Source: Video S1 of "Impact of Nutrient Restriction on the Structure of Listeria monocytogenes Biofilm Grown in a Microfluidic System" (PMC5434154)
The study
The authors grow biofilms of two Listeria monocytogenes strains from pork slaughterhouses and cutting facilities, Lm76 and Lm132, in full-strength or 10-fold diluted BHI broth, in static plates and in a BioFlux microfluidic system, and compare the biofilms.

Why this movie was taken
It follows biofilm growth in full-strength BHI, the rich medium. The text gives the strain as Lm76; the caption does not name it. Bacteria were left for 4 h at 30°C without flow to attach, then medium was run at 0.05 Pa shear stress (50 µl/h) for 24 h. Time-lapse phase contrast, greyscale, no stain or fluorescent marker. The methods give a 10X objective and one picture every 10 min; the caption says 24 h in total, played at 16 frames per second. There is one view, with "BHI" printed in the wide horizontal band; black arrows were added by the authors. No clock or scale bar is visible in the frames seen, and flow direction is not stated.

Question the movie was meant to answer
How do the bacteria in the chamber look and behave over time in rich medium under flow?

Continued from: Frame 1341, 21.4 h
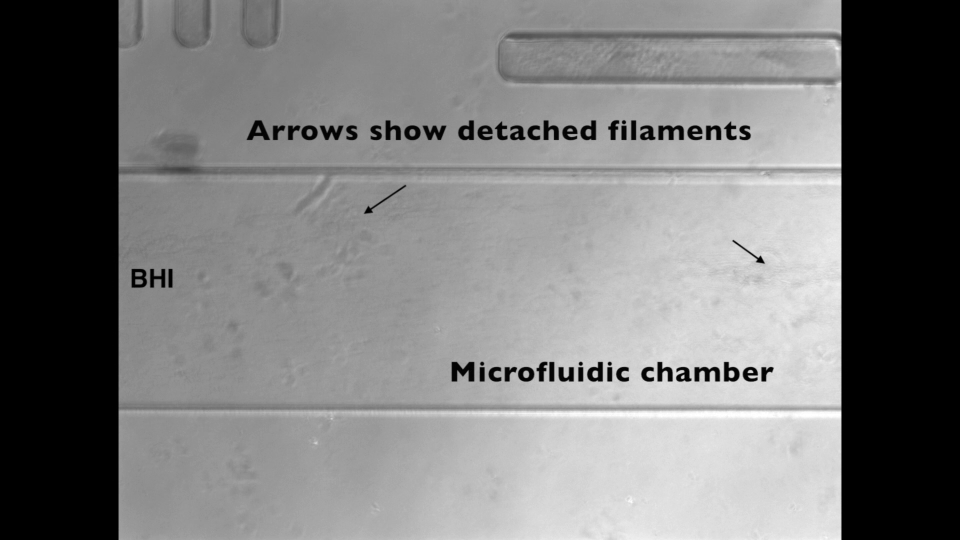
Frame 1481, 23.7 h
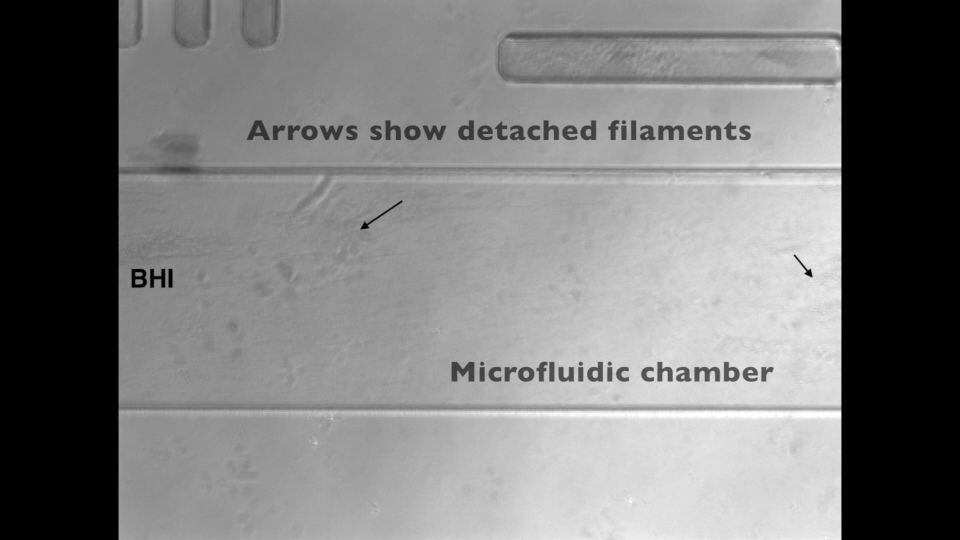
The mid-channel tangle of Listeria threads has lost its hold. It stayed in nearly the same place until about 22.2 h, growing denser toward the far end, and its site was clear in the next picture, about 20 labelled minutes later. The neighbouring spots remained, so this is loss of bacteria, not defocus, and it supports the authors' word "detached". Straight threads trail at the far edge of view just afterward and then fade; they may be remnants of the tangle or other chains.

Freely floating chains at this shear should cross the field in seconds, so pictures this far apart cannot show how the tangle left. Probably drag on the growing mass outpaced adhesion, after hours in which its threads crept away from the "BHI" end while still tethered.

Loss is local. A separate patch at the far end, toward the wall opposite the oblique streak, keeps its place, and threads near the "BHI" label thicken and lengthen; a third arrow briefly marks them. They may be growing there or gathering chains from upstream. No lasting mat has formed.

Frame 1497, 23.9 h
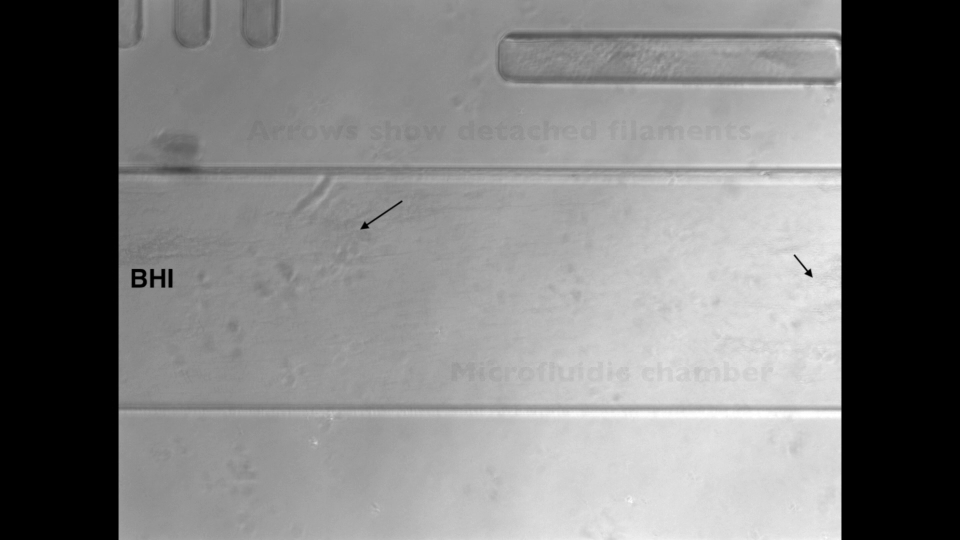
The Listeria threads do not grow, move or detach over this interval, because the same picture is still on screen while the authors' captions fade. The streaky patch near the "BHI" label and the loose tangles at the far end, around the second arrow and toward the wall opposite the oblique streak, keep their texture and place. The stillness therefore does not show that the remaining threads are firmly attached.

The hold began only at about 23.6 h, so it does not disturb the earlier sequence. The mid-channel threads built up over several hours in separate pictures and vanished between two successive ones. The labelled times remain approximate.

In this view, rich medium ends with sparse, probably chain-like threads along the flow, at least one patch of which lost its place, and no continuous resolvable mat.

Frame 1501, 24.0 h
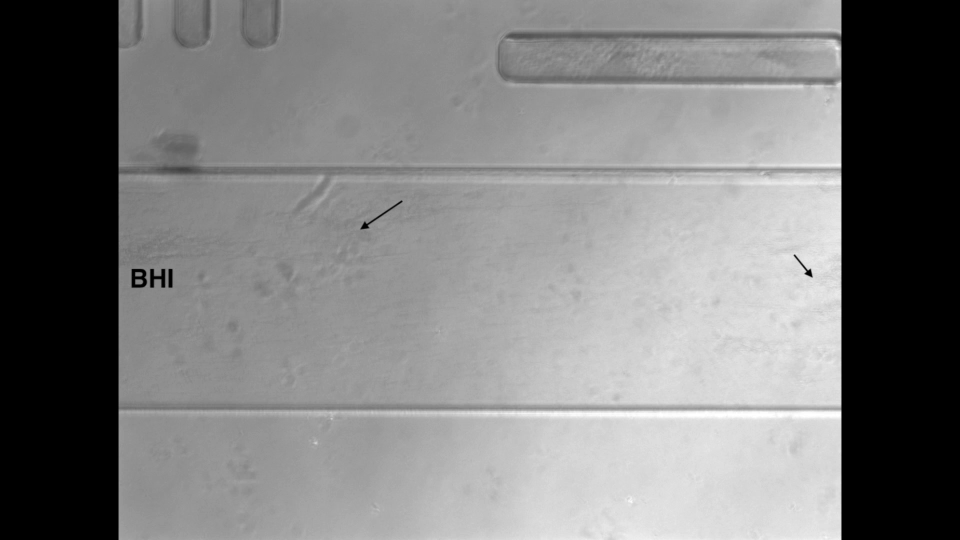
The Listeria threads show no growth, movement or detachment as the film ends, because the closing picture is still being held. The streaks near the "BHI" label, those around the second arrow and the fixed spots between them are unchanged. The loose tangle toward the wall opposite the oblique streak looks fainter only through compression of the last frame, so no bacteria have been lost there.

With the captions gone, faint lines along the channel are easier to follow and probably include thin chains drawn out by flow.

This view ends with sparse, patchy threads, at least one patch of which lost its place, and no resolvable continuous mat. Abundant nutrients alone did not give dense, firmly held biofilm here, though a thin layer could escape 10X phase contrast.

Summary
*Listeria monocytogenes* rods settle on a surface in still broth, then divide in flowing BHI. Biofilm builds only where adhesion and cell-to-cell cohesion keep daughters against the shear. From 0.0 to about 15 h on the labels, no structure in the channel could be clearly assigned to bacteria. The coarse spots and oblique streak never grew, so they are probably device marks. From about 16 h, thin threads along the channel darkened in mid-channel and by the wall near the first arrow, and they kept nearly the same places in successive pictures, so they were tethered. By 21.4 h the mid-channel threads had become a wavy tangle that crept slowly away from the "BHI" end. Between about 22.2 and 22.5 h it left its site, while fixed spots beside it remained. Threads near the "BHI" label strengthened from about 20 h to the end, and other patches stayed at the far end, without a resolvable mat. The closing picture is held from about 23.6 h. Distinct pictures come roughly every 15 labelled minutes, fewer than the stated 10-minute interval would give, so times are approximate.

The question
The movie answers the question partly. In rich medium under flow, the bacteria become visible late, as sparse threads along the channel, and at least one tangle does not keep its place. The 18.2 h and 21.4 h frames show its growth, and its loss falls before the 23.7 h frame. This supports the authors' "detached filaments", although I never saw a thread break away, and the first arrow marked featureless channel for most of the film. Single rods, a thin attached layer, growth rate and biofilm thickness cannot be read at 10X without a stain. This view alone cannot show the effect of nutrients. In the authors' side-by-side movie, the channel with 10-fold diluted BHI fills with a coarse network while the full-strength channel shows no comparable build-up, so sparse growth is not peculiar to this view.

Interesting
1. Threads appeared without visible microcolonies before them. They may have grown from an unseen thin layer or arrived from upstream. I am fairly sure of the pattern and unsure of its source. Fluorescent cells, higher magnification and views along the whole channel would separate the two.

2. The mid-channel tangle crept while tethered, then disappeared from its site between two pictures. Cells may hold each other more strongly than they hold the surface. Confidence is low to moderate, since it is one event and the pictures are far apart. Fast imaging and stepped shear, with DNase or proteinase treatment, would show which bonds fail. In strain EGD-e at 37°C, established full-strength BHI biofilms were unaffected by DNase, unlike those in diluted BHI (PMC4686886), so proteins may be the better first target here.

3. The threads could be chains whose daughters failed to separate, elongated cells, or matrix strands carrying few bacteria. DNA strands drawn out along the flow were seen in EGD-e in diluted BHI at 25°C, but no such DNA was seen in full-strength BHI (PMC4686886). I favour chains, with low confidence. Membrane, DNA and matrix stains would tell them apart; if they are chains, comparing strains altered in cell-separating wall hydrolases such as p60 would test whether chaining drives thread formation.

